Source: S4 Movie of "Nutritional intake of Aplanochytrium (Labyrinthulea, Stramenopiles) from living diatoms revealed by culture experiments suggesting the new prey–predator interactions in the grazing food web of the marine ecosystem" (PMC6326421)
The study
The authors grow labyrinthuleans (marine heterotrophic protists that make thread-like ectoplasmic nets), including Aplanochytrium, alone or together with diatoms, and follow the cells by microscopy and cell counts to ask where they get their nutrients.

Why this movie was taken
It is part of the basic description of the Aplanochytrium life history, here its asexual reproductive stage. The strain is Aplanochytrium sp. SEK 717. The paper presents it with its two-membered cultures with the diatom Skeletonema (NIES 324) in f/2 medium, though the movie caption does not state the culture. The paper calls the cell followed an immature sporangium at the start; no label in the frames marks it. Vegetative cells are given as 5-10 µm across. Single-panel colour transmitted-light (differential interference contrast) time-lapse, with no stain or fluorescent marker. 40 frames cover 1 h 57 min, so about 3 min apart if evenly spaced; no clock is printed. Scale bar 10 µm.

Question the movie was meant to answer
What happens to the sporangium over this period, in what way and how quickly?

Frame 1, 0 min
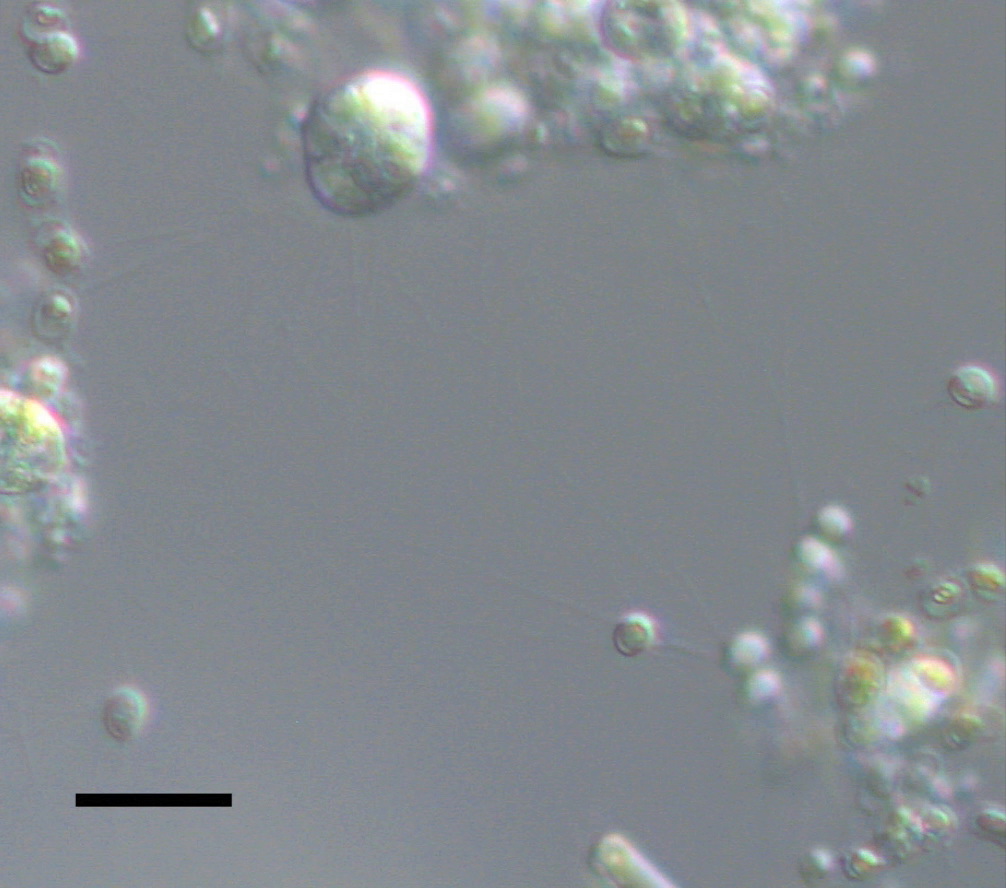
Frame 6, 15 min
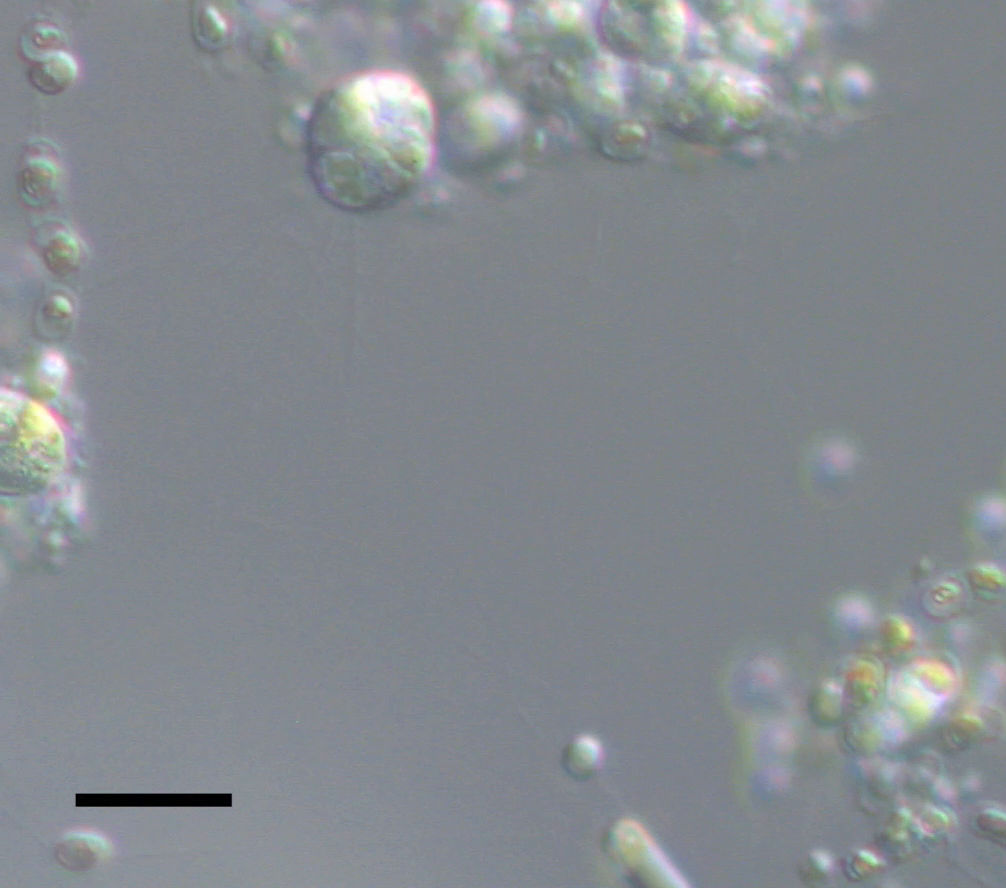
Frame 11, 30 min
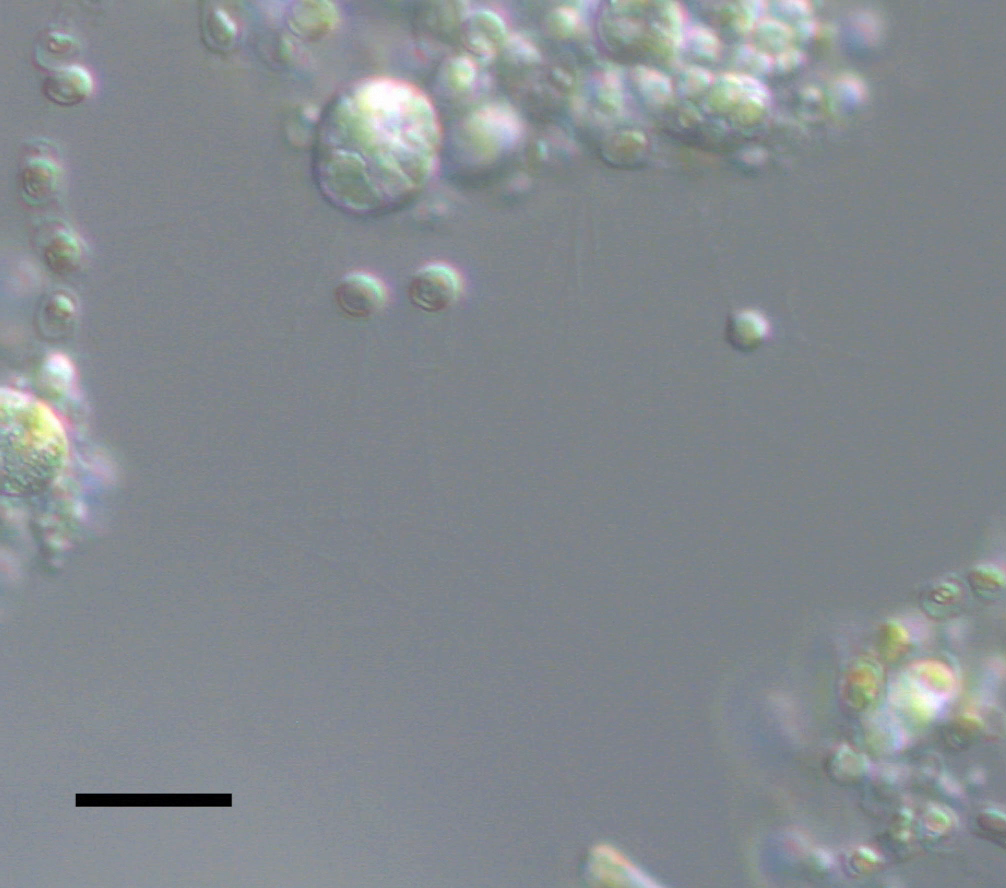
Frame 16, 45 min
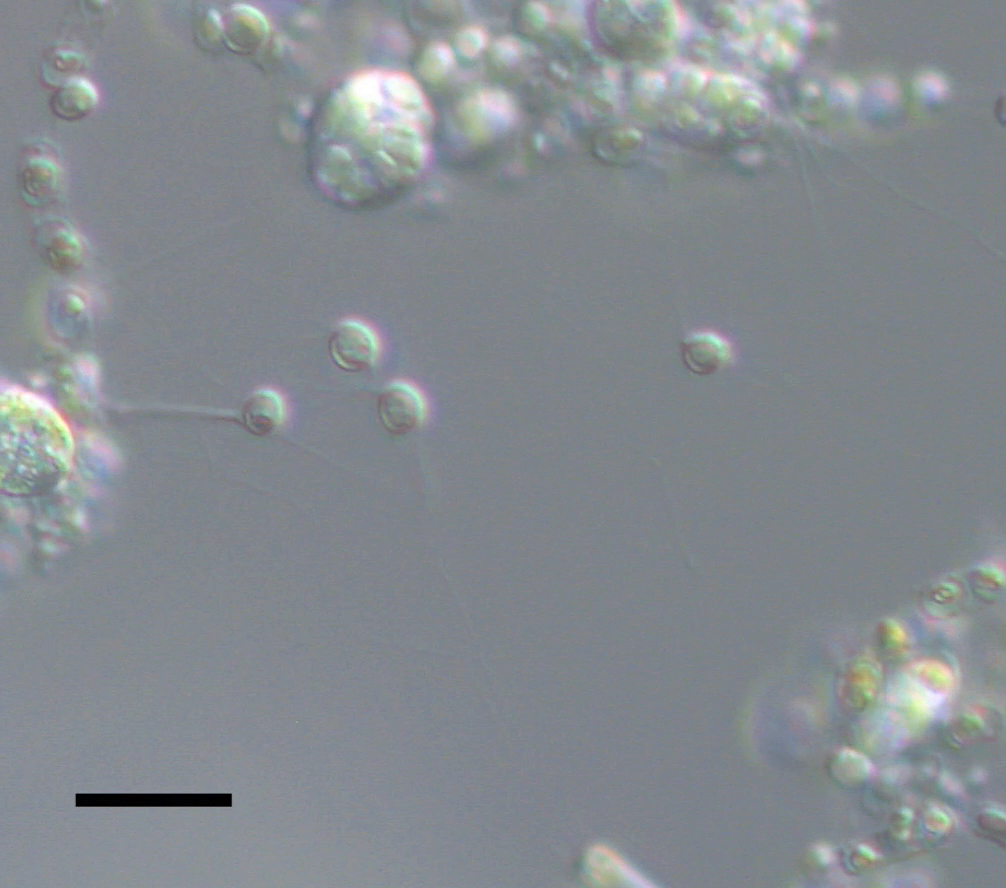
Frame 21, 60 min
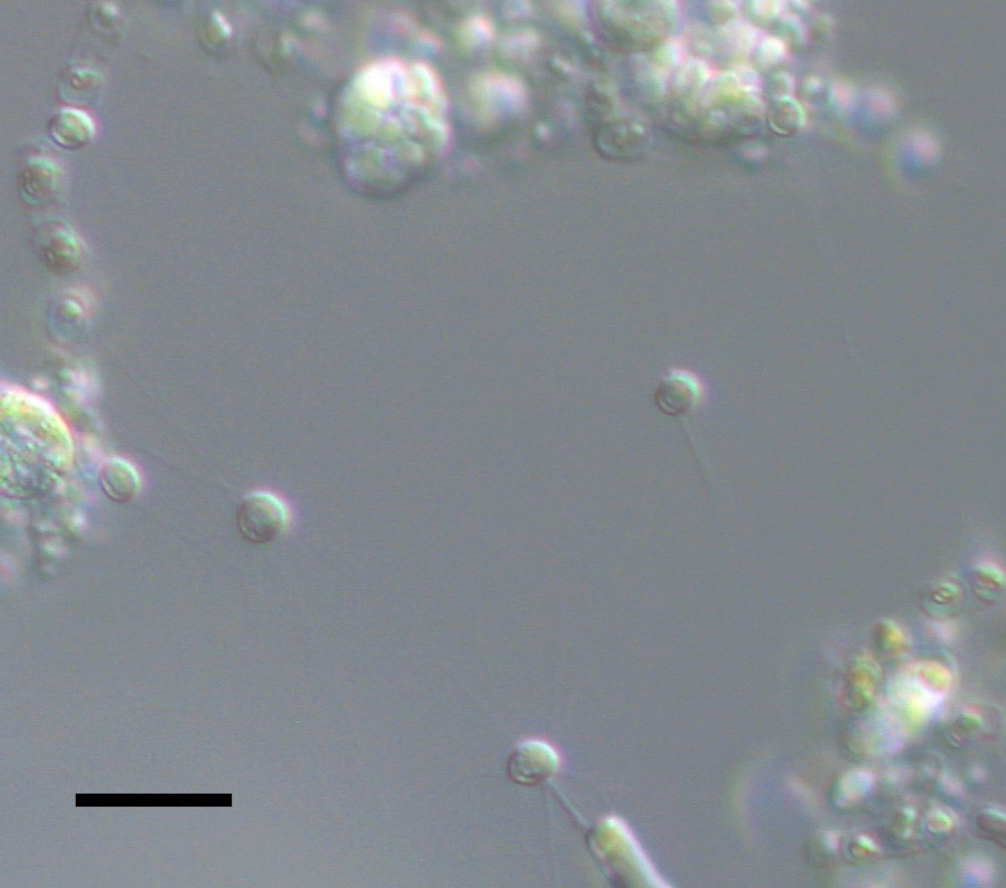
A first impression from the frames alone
The rod comes toward each arriving cell and retreats once the cell has passed, in two cycles. Seen: a cell joined to the rod's tip by a thread approaches by about 12-15 min, and the rod's tip creeps roughly 1-1.5 µm toward it. After the cell slips past (18-24 min), the tip falls back about 2 µm by 30-33 min. A second cell repeats this: thread at 48-54 min, tip advanced by 54-60 min, cell past the tip at 66 min, rod withdrawn and out of the field by 75 min. The golden-brown bodies stay put. Inference: the thread carries tension and the pull changes sign as the cell passes, so a 3 µm cell can move an object larger than itself. The notes treat only the second event as a hint; the repetition makes coincidence less likely.

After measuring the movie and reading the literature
A rod swings as threaded spores arrive and leave
In one movie a rod, probably a diatom, twice swings by one to two micrometres as a small gliding marine protist cell tied to its end by a thread arrives, and swings back after the cell has gone, but not every threaded cell moves the object it holds.

The deciding tests are missing: no thread was cut, the S4 rod's far end is out of view, and threaded diatoms in S1 were not all counted. The test that was run, step direction against cell bearing, is weak (lateral rho 0.49, p = 0.06, n = 15).

Aplanochytrium spores glide on fine ectoplasmic threads, and its nets are known to draw diatoms in. The question was whether single free spores also pull a rod, probably a diatom, and let it fall back after passing.

What is seen: 2 of 2 arriving cells in S4 go with a swing. Against a golden body that drifts by only a few pixels, the rod's tip rises 1.4 µm by frame 6 and falls about 3 µm by frame 12, then rises 2.4 µm over frames 16-19 and swings out of view by frame 26. With no cell near, steps are 0.3 µm or less. Threads end on the tip in both approaches.

What speaks against the first reader's account: the rod swings sideways and hardly advances. Movement starts slightly before a thread can be detected, and some drops come while the cell is still approaching. The tip rebounds 1.3 µm at frames 12-13 with no attached cell in view, and at frames 24-25 it swings away from a third cell threaded to it.

Other movies: in S1 one rod moves about 5.7 µm, about 4 µm of it toward a spore, as a thread strengthens. It had wandered before that, and its later move is confounded by a second cell, so it repeats the pull but not the return. An empty shell in S1 stays put while threaded spores pass. S2 shows the known draw-in by an aggregate; in S3 a threaded diatom does not move; S5 is too coarse. Overall a threaded free spore moved its object in 3 of 5 noticed cases.

The best account is that threads carry load and the tethered cells cause most of the S4 swings (about 70%). Reversal of the pull as the cell passes is less likely (about 30%) than release, recoil or nudging. Tension, motor and the rod's identity are untested.

The source paper, the nearest known work, reports nets drawing diatoms to aggregates; Fig 4, made from this movie, leaves the rod unmarked. Figs 1, 3, 5 and S2 stayed unopened. A later paper repeats that nets attract prey, and another describes actin in a related network. What is left as new is small: single spores rather than an aggregate, in one movie plus one partial case. Fig 4 and the caption disagree threefold on time, so no speeds are given.

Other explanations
1. Unseen cells or threads pull the off-field end of the rod and the visible cells are incidental: about 20% as main cause. For: 12->13 rebound, 24->25 swing, movement before a visible thread. Against: phase with two arrivals, quiet interval 13->16.
2. Release, elastic return, or the rod being nudged by the passing cell, instead of a pull of reversed sign: about 50% for the return phase alone. For: rebound at 12->13; no thread seen from the tip to a departed cell. Against: frame 12 lies about 2 µm, and frame 25 about 2.5 µm, beyond the start of its cycle.
3. Brownian motion or self-movement of the rod: about 8%. For: the S1 rod wandered before a thread was seen. Against: quiet S4 steps; Skeletonema is a centric, non-gliding diatom (established knowledge), but the species of the rod is not shown.
4. Stage drift, focus or tracking error: about 2%.

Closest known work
PMC6326421 (source, opened): nearest. Same strain; nets of an aggregate draw diatoms in. Left as new: a single free spore, rather than an aggregate, going with a rod's swing and its fall afterwards (2 of 2 arrivals in one movie), and a likely single-spore pull on one S1 rod.
PMC13685785 (opened, passages only): says aplanochytrid nets adhere to and attract prey, forming aggregates. No single-cell mechanics in the passages read.
PMC12221091 (opened, passages only): thraustochytrid network has an actin cytoskeleton and seeks and attaches to food; another genus, no pulling of objects in the passages read.
Searches for labyrinthulid gliding force, slime-net traction and foraminiferan prey pulling gave nothing nearer; older motility papers may lie outside this open collection.

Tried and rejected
Stage drift or focus: rejected with the golden-body track. The simple rule that each step points to the nearest cell: not established. A thread in frames 2-4: no ridge at the cell bearing in frames 2 and 3 and only background-level signal in frame 4, although the same measure finds clear threads at 5, 19, 20 and 25. S1 as a clean repeat of the return: withdrawn, because a second cell and a poor mask confound frames 219-229. Left landmark track unreliable late (score about 0.6). S2 template track lost the pair at about frames 100-116 (score 0), so no S2 speed is given. Speeds dropped because the paper gives two clocks.

